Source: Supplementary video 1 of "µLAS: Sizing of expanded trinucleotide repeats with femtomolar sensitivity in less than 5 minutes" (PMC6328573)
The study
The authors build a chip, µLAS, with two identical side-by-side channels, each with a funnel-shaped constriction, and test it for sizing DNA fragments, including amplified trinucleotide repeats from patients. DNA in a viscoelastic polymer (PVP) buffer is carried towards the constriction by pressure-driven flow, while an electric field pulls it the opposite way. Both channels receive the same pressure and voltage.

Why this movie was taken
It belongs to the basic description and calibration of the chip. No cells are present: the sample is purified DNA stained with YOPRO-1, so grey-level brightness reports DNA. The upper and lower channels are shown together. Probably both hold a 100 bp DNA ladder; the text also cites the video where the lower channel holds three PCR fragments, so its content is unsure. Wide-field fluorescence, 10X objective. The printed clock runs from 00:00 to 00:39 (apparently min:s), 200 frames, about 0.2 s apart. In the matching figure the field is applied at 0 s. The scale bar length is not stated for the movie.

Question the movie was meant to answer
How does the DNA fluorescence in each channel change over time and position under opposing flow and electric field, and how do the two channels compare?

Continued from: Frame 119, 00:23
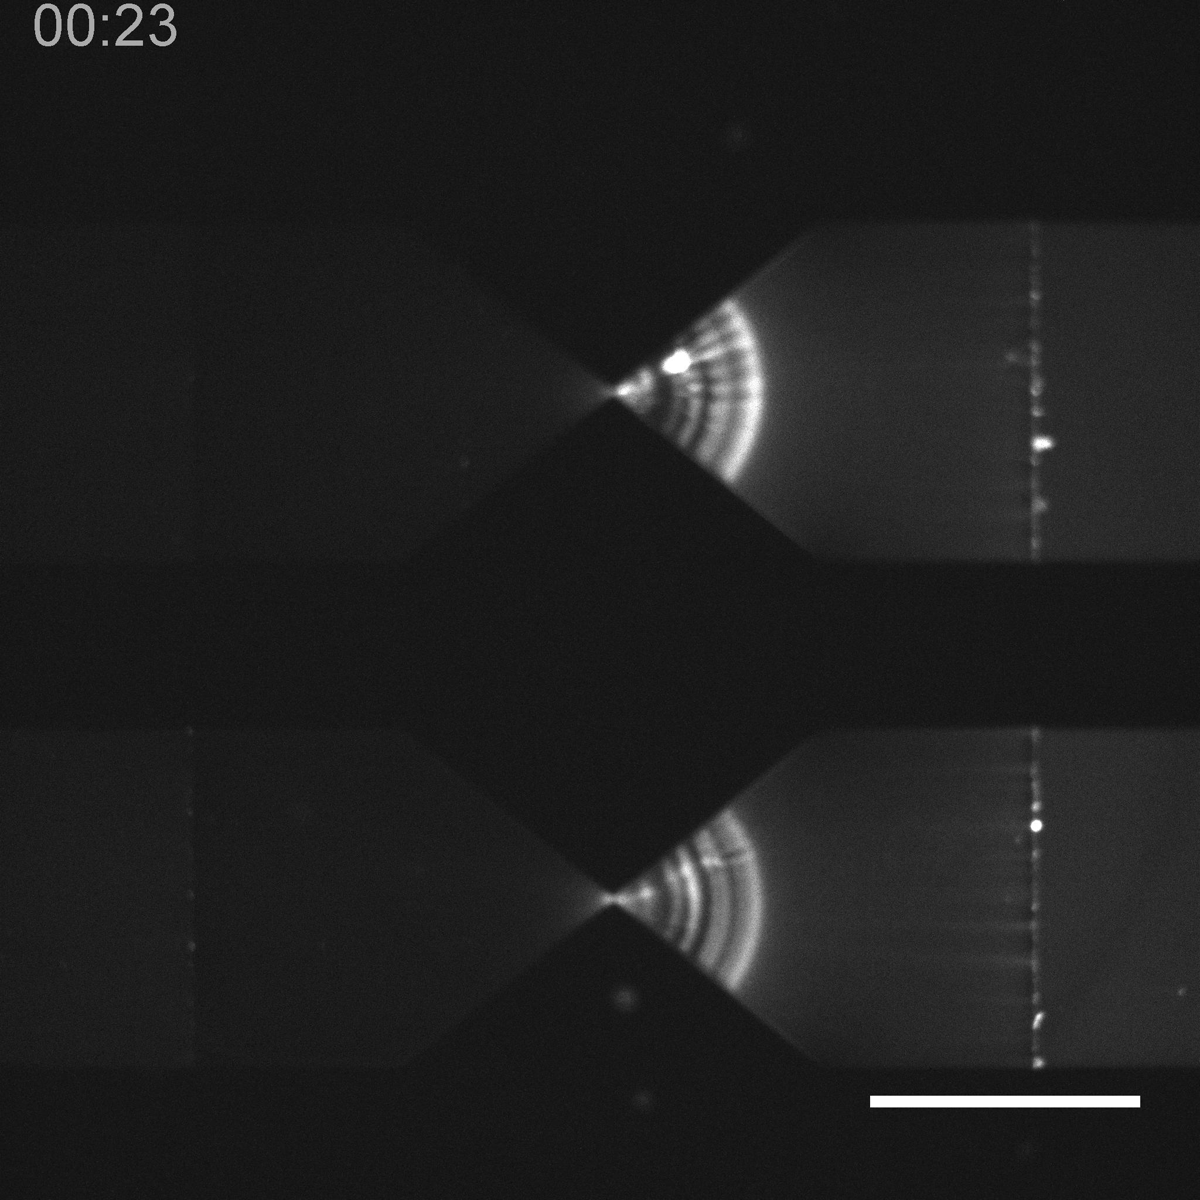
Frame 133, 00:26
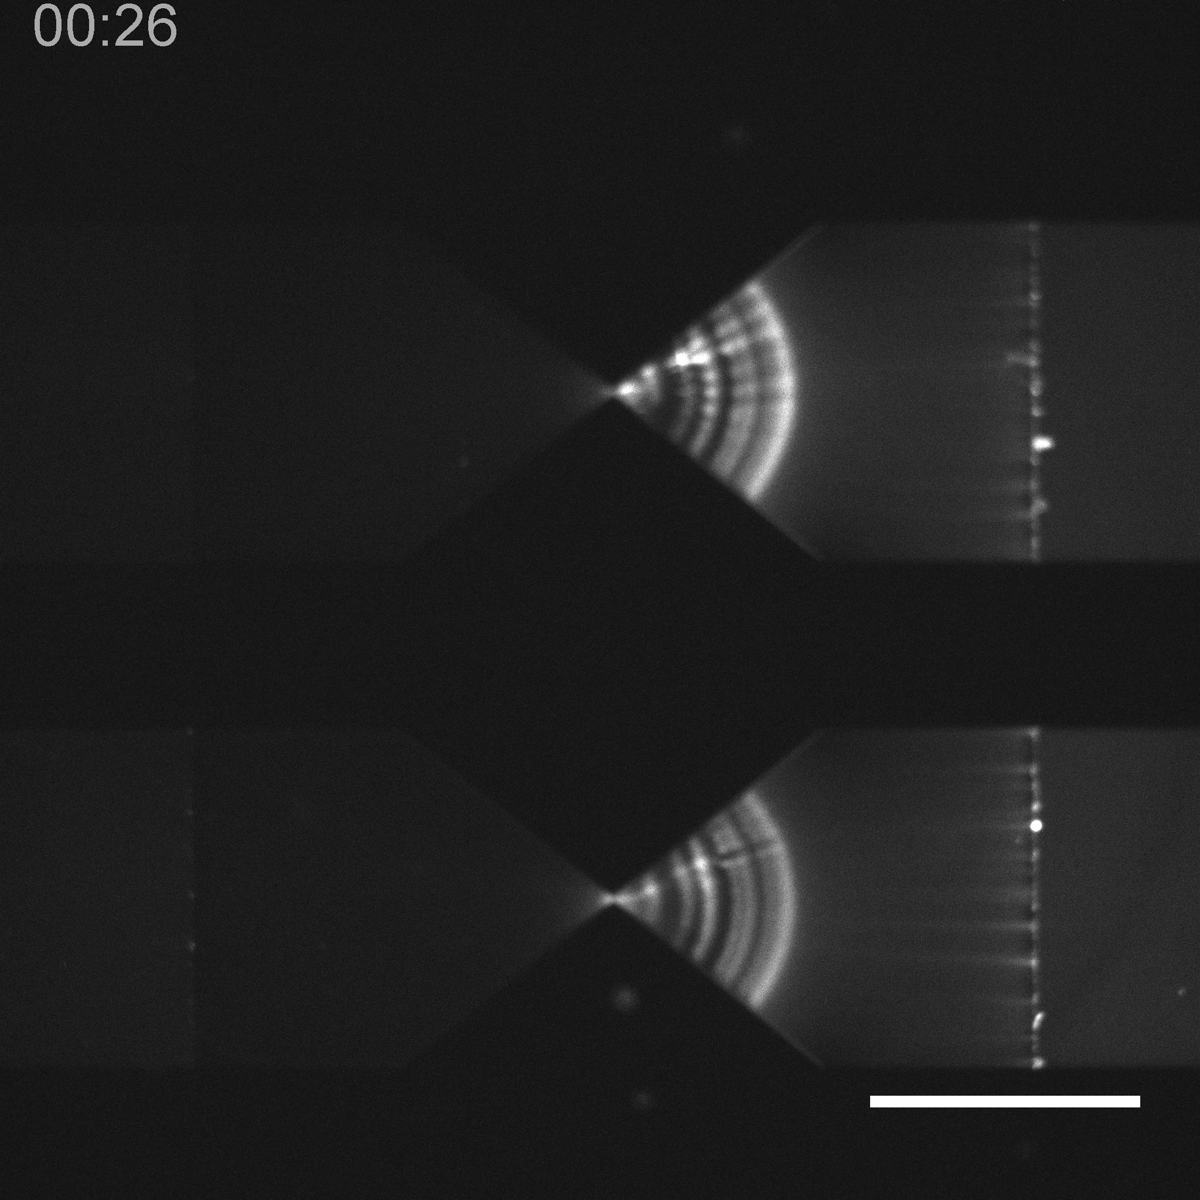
The ladder-like DNA populations keep migrating upstream and drawing apart. The outer front is between a fifth and a quarter farther from the throat than at 00:23, level in both channels, so the twin force balance still matches but has not settled. The lower channel now resolves at least five arcs, which argues further against three PCR products alone. Its enriched inner rung travels outward with the rest, as a true size class should.

The upper wall clump loses most of its saturated core and breaks up. One bright piece stays over the stuck streak, while others move outward in line with the arcs, as if snagged DNA were being released into the passing bands. The lower radial slit still starts at the stuck mark and reaches farther across the outer arcs as they move away, which supports a wake behind an obstacle. Evenly spaced spokes in the upper channel hold the same angles, so they too are carried outward rather than newly formed.

The particle-lined edge gains DNA faster in both channels, and streaks from it toward the throat lengthen. Because the edge brightens rather than fades, it is collecting DNA from the inflow, not just shedding old material.

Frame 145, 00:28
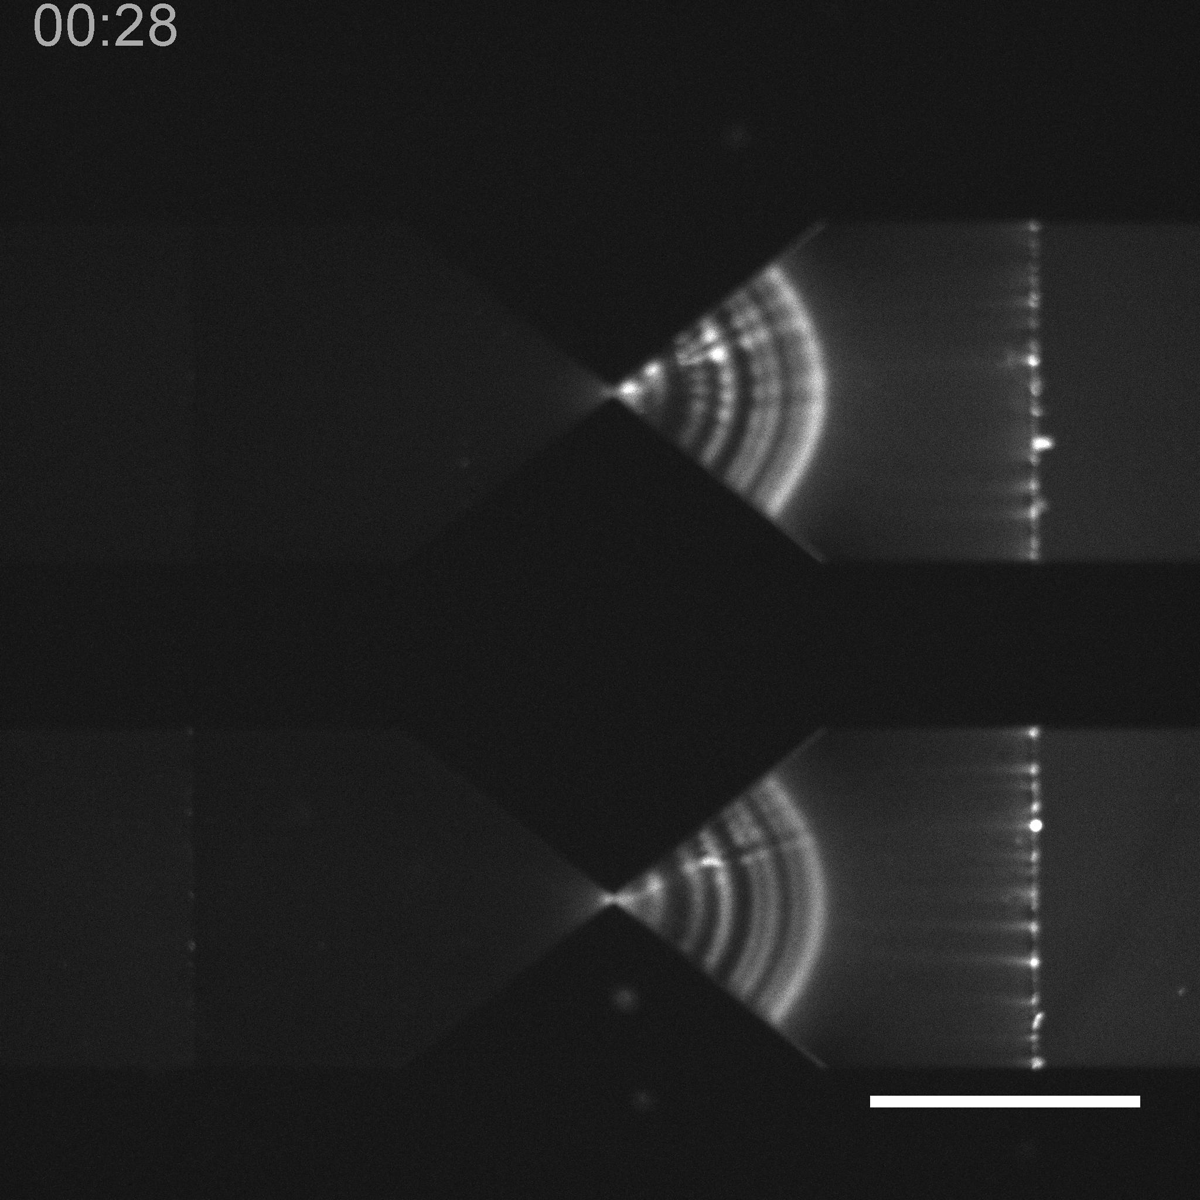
The ladder-like DNA is still moving upstream in both channels, as if the whole balance between flow and field were shifting. The outer front is again about a sixth farther from the throat, level in the twins, and the enriched inner rung moves out by a similar proportion. The pattern therefore enlarges nearly to scale, which fits a gradual change in the balance shared by all sizes better than each fragment settling independently; the applied settings are not visible, so this is a guess.

A second trap is now competing for the DNA. The particle-lined edge has roughly doubled its gain since 00:26 and beads along it brighten in both channels, while the funnels fill at only about half their earlier rate. The edge is probably intercepting molecules before they reach the arcs.

In the upper channel, the brightest remnant of the clump has travelled outward into the enriched rung, leaving only faint specks on the stuck streak. In the lower channel the rung flares where it meets the stuck mark. Both support snagging and release. Near both throats a spot against the same wall moves outward with a faint arc, perhaps the shortest fragments.

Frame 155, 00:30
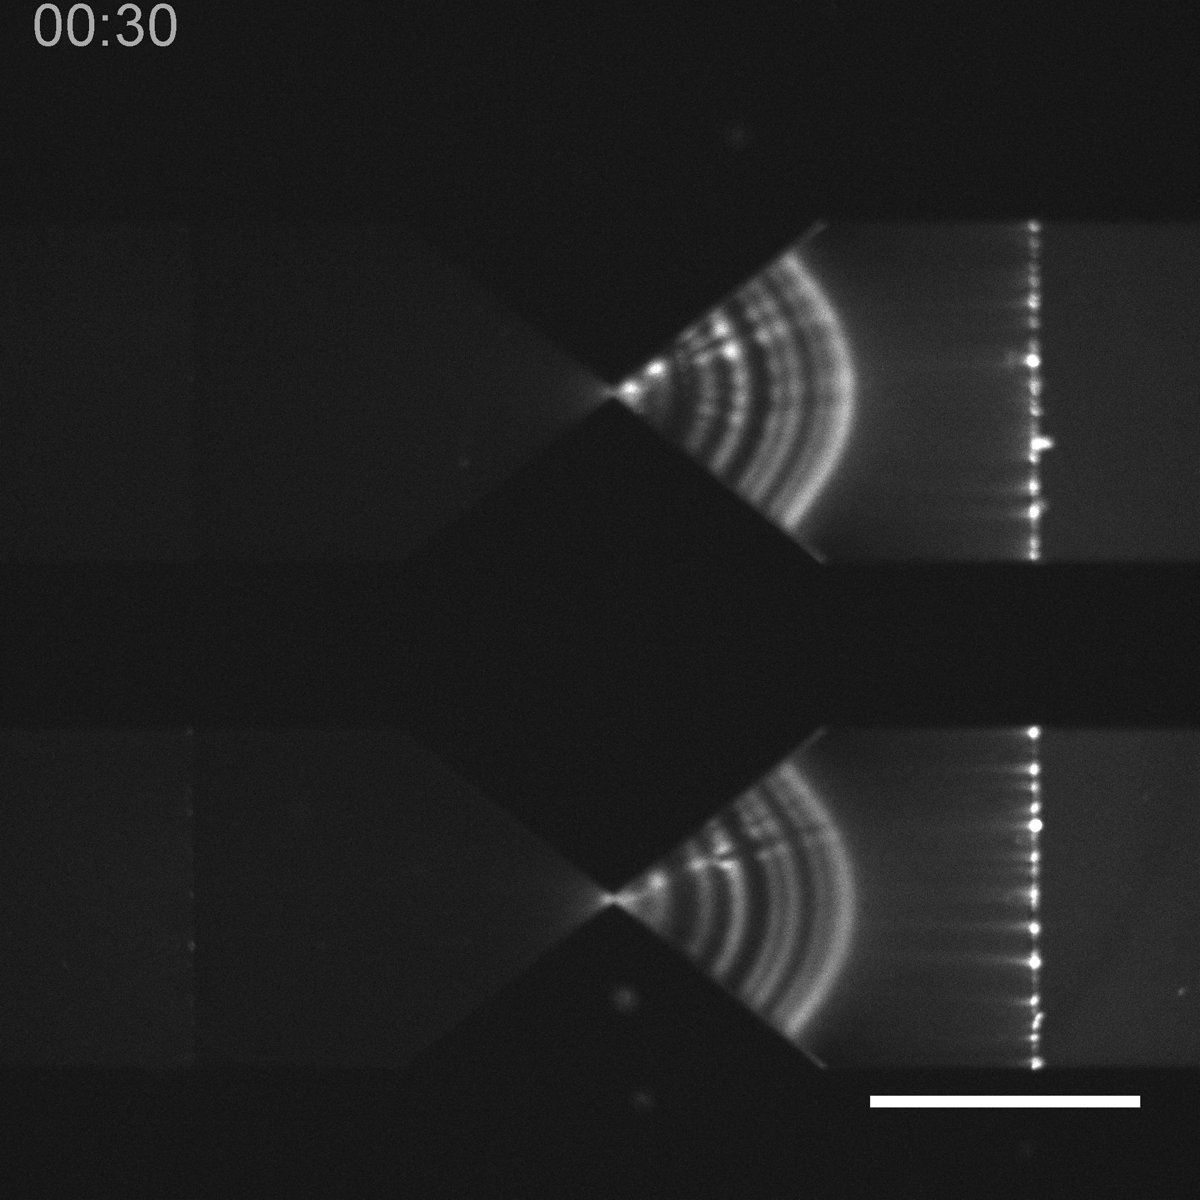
The DNA ladder is still being carried upstream in both channels, and it now separates more finely. The broad population between the enriched inner rung and the outer front shows a closely spaced pair of arcs, probably fragments of neighbouring length pulling apart as the pattern expands.

The front and the enriched rung each lie about an eighth farther from the throat, level in the twins, and the arc inside the rung a little less. This still broadly fits a shared shift in the flow-field balance rather than each size settling independently.

The funnels have almost stopped gaining DNA, while the particle-lined edge keeps gaining. The supply has not ended; it is now being caught at the edge, perhaps because electrophoresis has begun to win there for the slower-moving, longer molecules.

The middle of the front now bulges past the funnel mouth, although its ends are still on the sloping walls. In the straight channel ahead, flow and field should vary little with distance, so the longest fragments may soon lose the gradient that focuses them into a band.

The upper clump remnants keep dimming as they travel with the inner rung, consistent with crowded DNA dispersing. Spots and spokes remain, so that channel's bands are still uneven.

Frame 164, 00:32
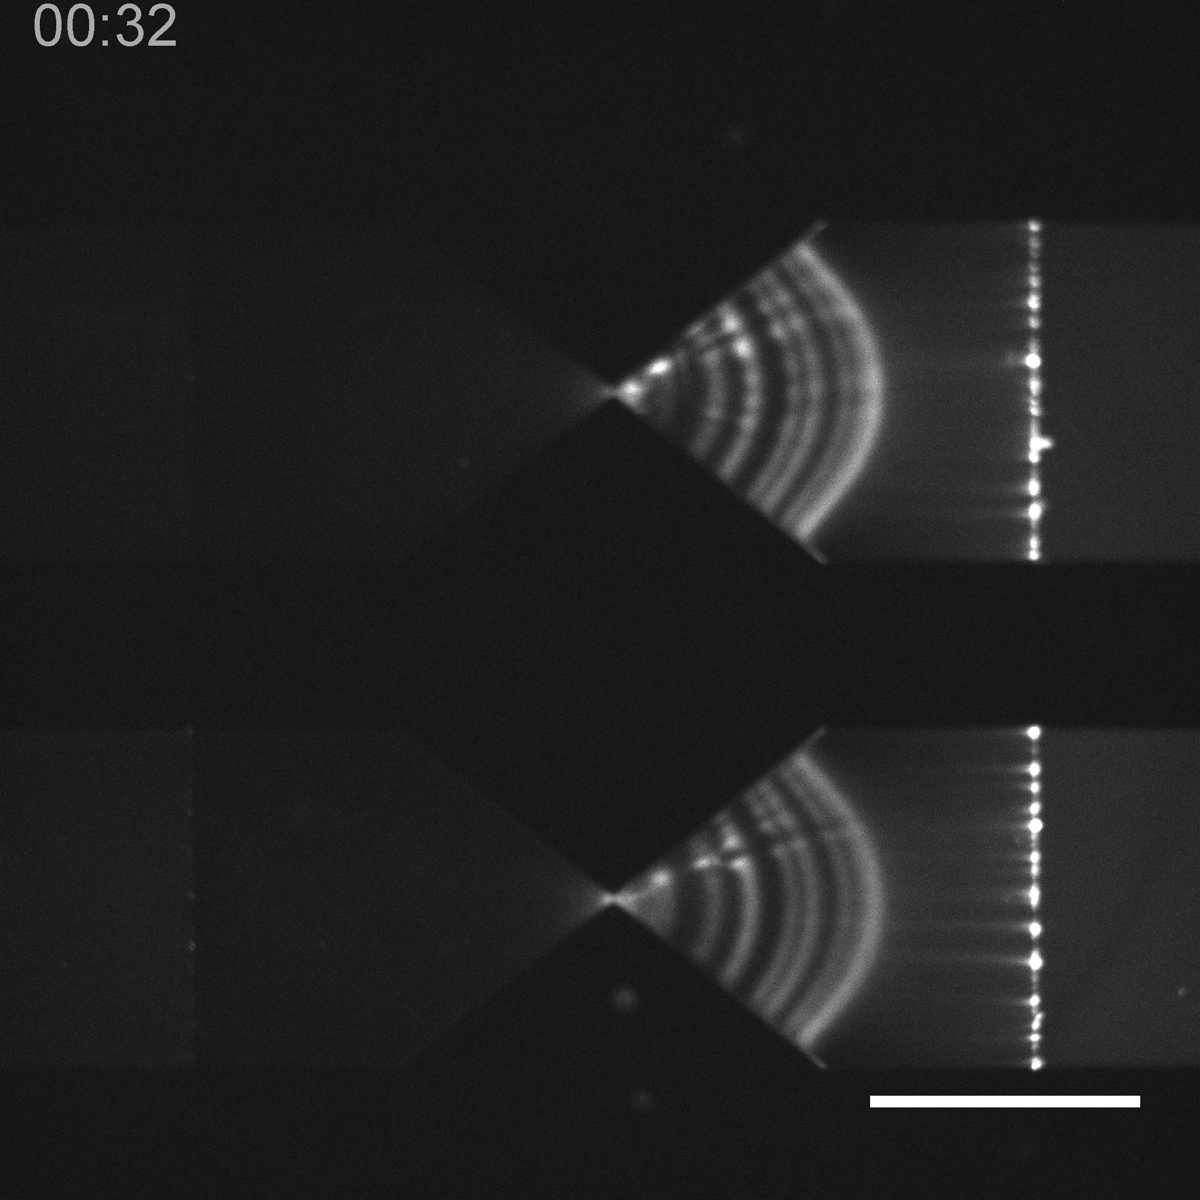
The DNA ladder continues its upstream shift, level in both channels, and the near-proportional expansion seen until 00:30 begins to break. Along the midline the front gains about an eighth in distance from the throat, but the enriched rung and the closely spaced pair only about a tenth, and the arc inside the rung slightly less. A shared change in the flow-field balance can still explain this if it carries fragments farther where gradients are gentler.

The front is also starting to follow the geometry of the funnel mouth. At the walls it gains only about three-fifths as much ground as at the centre, so the longest fragments no longer form a simple circular arc. Flow and field should weaken in the corners where the funnel meets the straight channel, so a band tracking constant local force would probably lag there and bulge at the centre.

The pair behind the front is now clearer as neighbouring lengths separate. The front stays broad but defined: the loss of focus I anticipated is not evident yet. The funnels no longer gain DNA, while beads along the particle-lined edge keep brightening and start to join, so most newly arriving DNA is probably stopped there.

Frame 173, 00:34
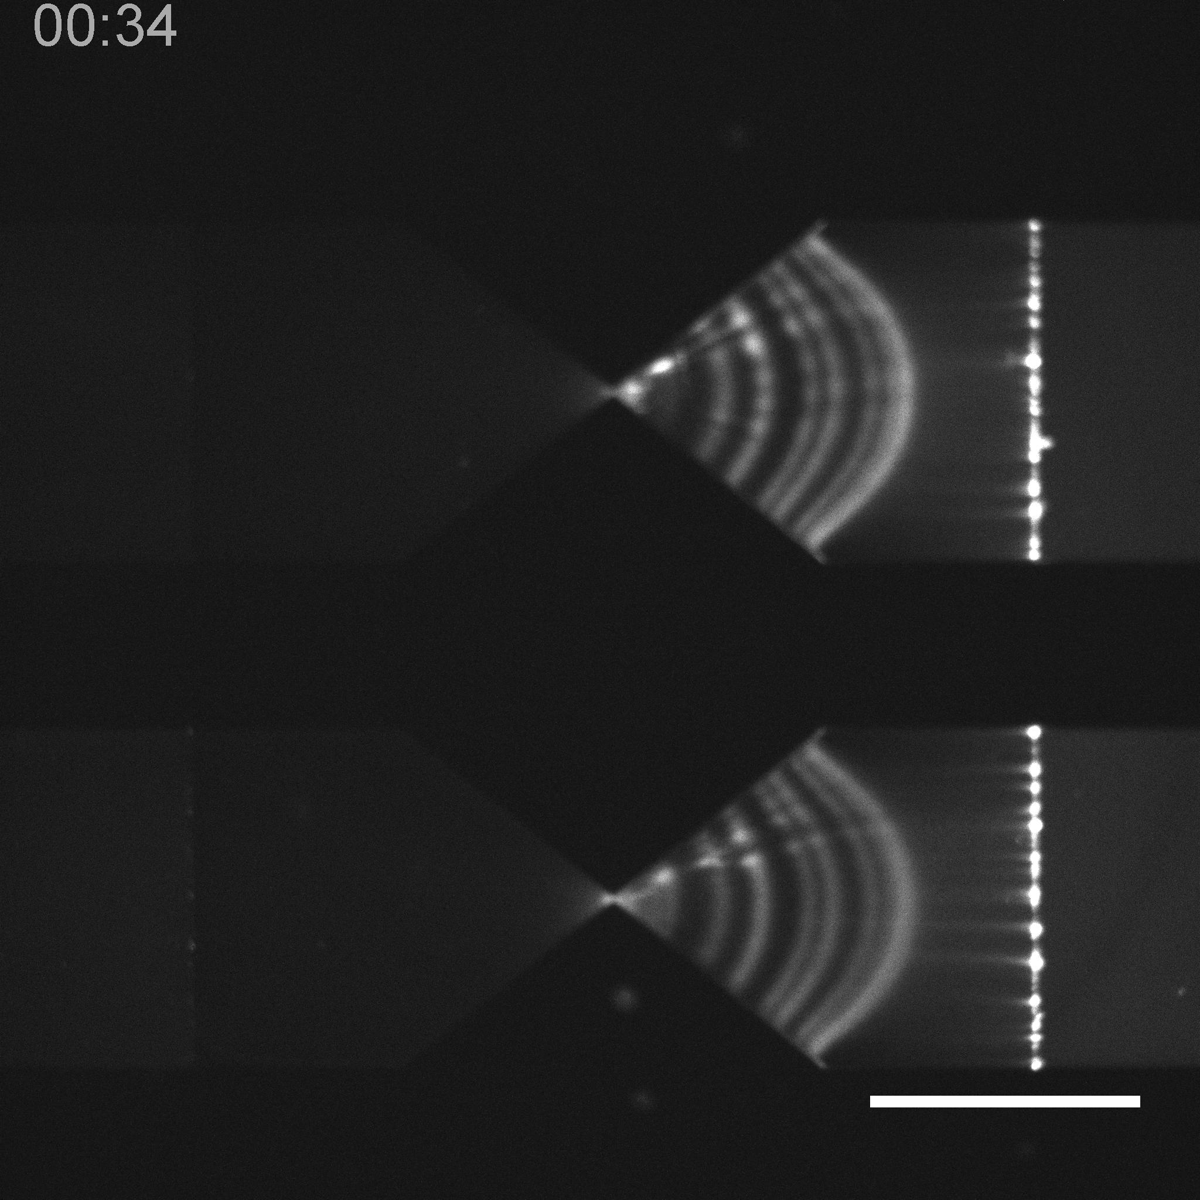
The ladder-like DNA is still drifting upstream, level in both channels, with longer fragments gaining proportionally more. Along the midline the front gains about an eighth in distance from the throat, the closely spaced pair about a tenth, and the enriched rung and the arc inside it only about a twelfth or less. The middle of the front lies well beyond the funnel mouth, where flow and field should change more gently with distance. The same shift in their balance would then carry the longest fragments farther, while steep gradients near the throat hold shorter ones. Different migration speeds could also contribute.

At the walls the front still lags, with its ends now close to the corners, so its bulge deepens. It remains a defined band, so focusing persists there, and a faint separate arc is appearing just behind it.

The clump remnants continue outward with the enriched rung. The spots against the wall near each throat also creep outward, at about the same distance in the twins and with a faint arc beside them, so they are probably the shortest resolved fragments. The particle-lined edge keeps collecting DNA, and the funnels have begun to lose a little.

